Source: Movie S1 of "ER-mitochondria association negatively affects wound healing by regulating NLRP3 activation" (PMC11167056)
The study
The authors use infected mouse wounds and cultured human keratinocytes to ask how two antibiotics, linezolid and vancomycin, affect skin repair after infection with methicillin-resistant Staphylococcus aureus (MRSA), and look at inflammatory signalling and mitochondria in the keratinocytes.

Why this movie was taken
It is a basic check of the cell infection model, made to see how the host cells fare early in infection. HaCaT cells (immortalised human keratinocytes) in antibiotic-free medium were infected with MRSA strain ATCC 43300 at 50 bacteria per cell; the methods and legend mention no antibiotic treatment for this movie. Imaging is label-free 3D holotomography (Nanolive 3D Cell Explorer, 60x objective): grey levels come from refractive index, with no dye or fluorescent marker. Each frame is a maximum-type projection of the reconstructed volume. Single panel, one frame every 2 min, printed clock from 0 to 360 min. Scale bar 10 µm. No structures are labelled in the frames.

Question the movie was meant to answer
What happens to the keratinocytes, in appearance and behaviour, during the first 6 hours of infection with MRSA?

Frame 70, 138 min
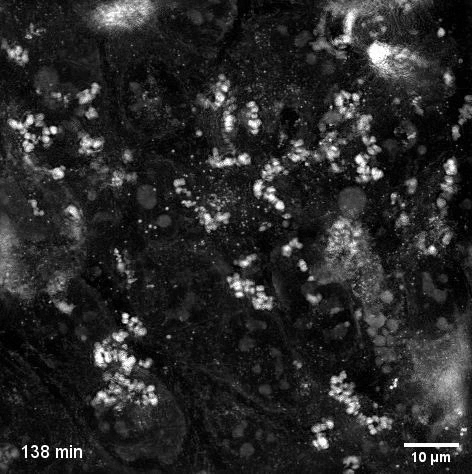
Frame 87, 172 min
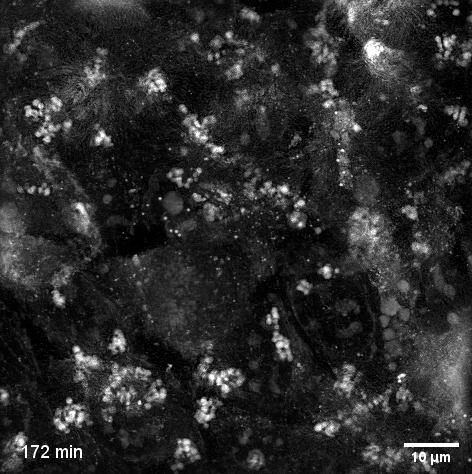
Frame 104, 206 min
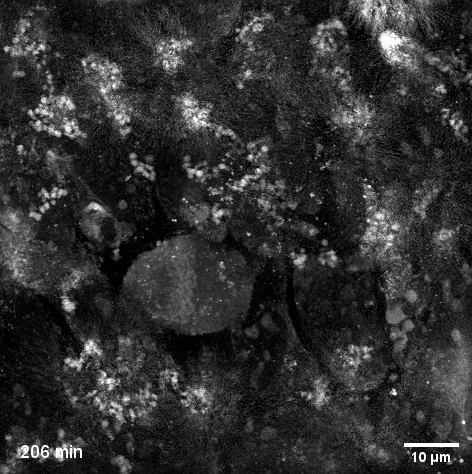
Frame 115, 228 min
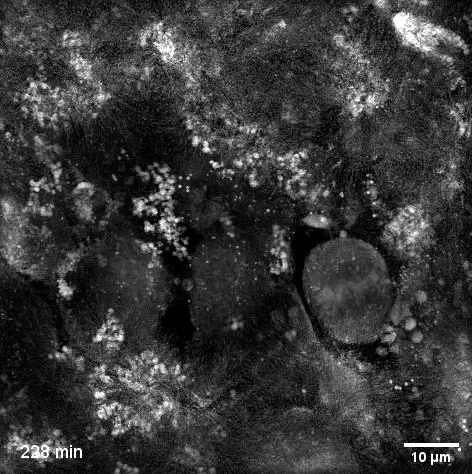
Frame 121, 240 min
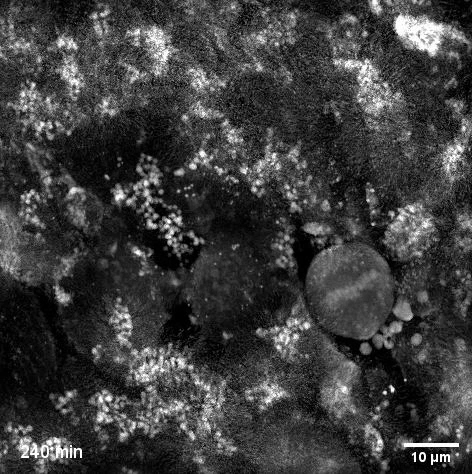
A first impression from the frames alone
Dividing keratinocytes lose the cocci lying over them, and their daughters stay sparsely colonised. Frames: an MRSA group lies over the border of the first cell at 122–154 min. It shifts toward the cell's right edge by 164–172 min as the cell thickens, and the rounded cell at 194–206 min has almost no cocci across its face. The second cell carries a compact cocci group over its lower part at 204–206 min. That group is gone by 216 min, radiating fringes mark the same pole at 226 min, and the metaphase cell at 236–262 min is nearly bare. The zone holding the daughters stays much emptier than the bacterial masses above and below it through 360 min. Inference: mitotic rounding and respreading may shed or sweep off surface-bound cocci, or lift them above the reconstructed depth, which would place them on the apical side. Division could then act as local clearance of an infected epithelial surface. The notes report cluster movement but not this lasting difference between divided and undivided cells. It rests on two cells.

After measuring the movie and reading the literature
Rounding skin cells shift bacteria; clearance unproven
As two infected skin cells rounded up to divide, the clump of MRSA over each blurred and vanished from the image while a clump appeared nearby, but a third rounding cell ended as crowded as its surroundings and an undivided neighbour ended as bare as the daughters, so division is not shown to clean cells of bacteria.

The clearest thing against this finding comes first. A third cell, which rounds at the lower edge and shows a plate-like bar, ends 19.5% covered by cocci, as crowded as its surroundings; and an undivided cell beside the daughters, followed by its nucleoli, ends as bare as they do (1.0-4.7% at 276-338 min). Lasting clearance by division is therefore not supported. There is no second movie and no z-stack.

What is real is what happens during rounding, in 2 of 3 cells. A group of MRSA on the right border of the first cell fades from 23.6 µm2 at 150 min to nothing at 170 min while sharp clumps appear just below and to its right. In the second cell a clump of about 12 µm2 softens and becomes radial fringes over the same pole; grey level there rises from 57 to 76, then drops at 230 min, just as a sharp clump of 19 µm2 appears about 11 µm away. The third cell had no compact clump to lose.

Fringes are what scatterers outside the reconstructed depth would give. I infer that cocci on the upper surface are lifted and then slide off. That part is untested, and several measurements weaken it. The first cell shows no rise in grey level. Patches as large as these two appear in only 1.9% and 6.6% of random searches, but patches of at least 12 µm2 appear in 24-32%. The second cell's patch is bigger than the clump it lost and lies as close to the third cell. Sharpness across the whole field improves at about that time. Remaining on the cell, out of depth, is the main rival.

The daughter zones do finish sparser than the bacterial masses, 7.7% and 5.8% against 21.9% and 14.8%. But the first cell's centre was only 1.4-5.2% covered before it rounded, and the right daughter carried 13.7% at 260 min and 10.7% at 338 min. Early sparseness does not by itself predict late sparseness, so the cause of the empty strip is open; patchy clumps are enough to explain it.

The paper uses the movie only to say that infected cells still divide; neither its text nor Figs 2-6 and Supplementary Figs 2-3 report bacteria per cell. The nearest paper opened reports S. aureus delaying host mitosis, not movement of surface cocci. What remains new is small: two cells in which rounding coincided with displacement of a clump.

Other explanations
1. Shedding plus lasting protection of daughters (about 10%). For: in 2 of 3 cells cover changes 0.9- to 1.6-fold against 1.7- to 3.7-fold in the masses. Against: third cell ends at 19.5%; undivided neighbour as bare; right daughter reaches 13.7% and 10.7% at times.
2. Pure depth artefact: cocci remain on the cell above the reconstructed volume (about 20%). For: fringes in cell 2, field-wide sharpness jump at 234 min, cocci over the third cell as it flattens at 264-288 min. Against: cell 2 has no fringes from 230 min though still round, and its daughters hold only 2.3-2.7% at 288-298 min.
3. Uptake or killing (below 5%). Against: loss within minutes, with patches appearing beside the cells; not directly tested.
4. Ordinary cluster drift unrelated to mitosis: clusters move over the undivided cell too, and sudden patches are common. May contribute to all.

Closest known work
Nearest opened: PMC3662696 (passages): S. aureus delays G2/M in HeLa and MAC-T, and G2 favours infection; plates are centrifuged to avoid losing mitotic cells on washing. Same pathogen and host cycle; differs in measuring intracellular load and mitotic index, not surface cocci during rounding.
PMC8805028 (opened, passages): live DIC of Salmonella on enteroid monolayers; surface bacteria linger, about 3% detach. No host-mitosis effect in passages read.
PMC13317361 (opened, passages): holotomography of gonococci on fixed HeLa, using axial sections; no mitosis in passages read.
PMC10104879, PMC9106588, PMC3924242 (search abstracts only): mitotic cells reduce matrix adhesion, round up, and stop clathrin uptake.
What is left as new: the displacement of a surface clump during rounding, in two cells. Nine searches found no such report; openly licensed titles and abstracts only.

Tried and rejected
Random-window percentiles looked supportive but windows overlap and cover is patchy, so they are not significance. Early low cover does not predict late low cover (r about -0.05), so starting emptiness alone does not explain the daughter zone; low-start windows end at a median 15.5%, range 3.7-23.4%. My first count, loss in 3 of 3 cells, was dropped: the third cell had no compact clump before rounding. Fringes as a sign common to both cells were dropped: grey level does not rise in cell 1. Area matching of lost and new patches gives only weak support. Cell 2's pole cover after 214 min was discarded because fringes count as cocci. The fixed box for the undivided cell was replaced by a disc following its nucleoli.

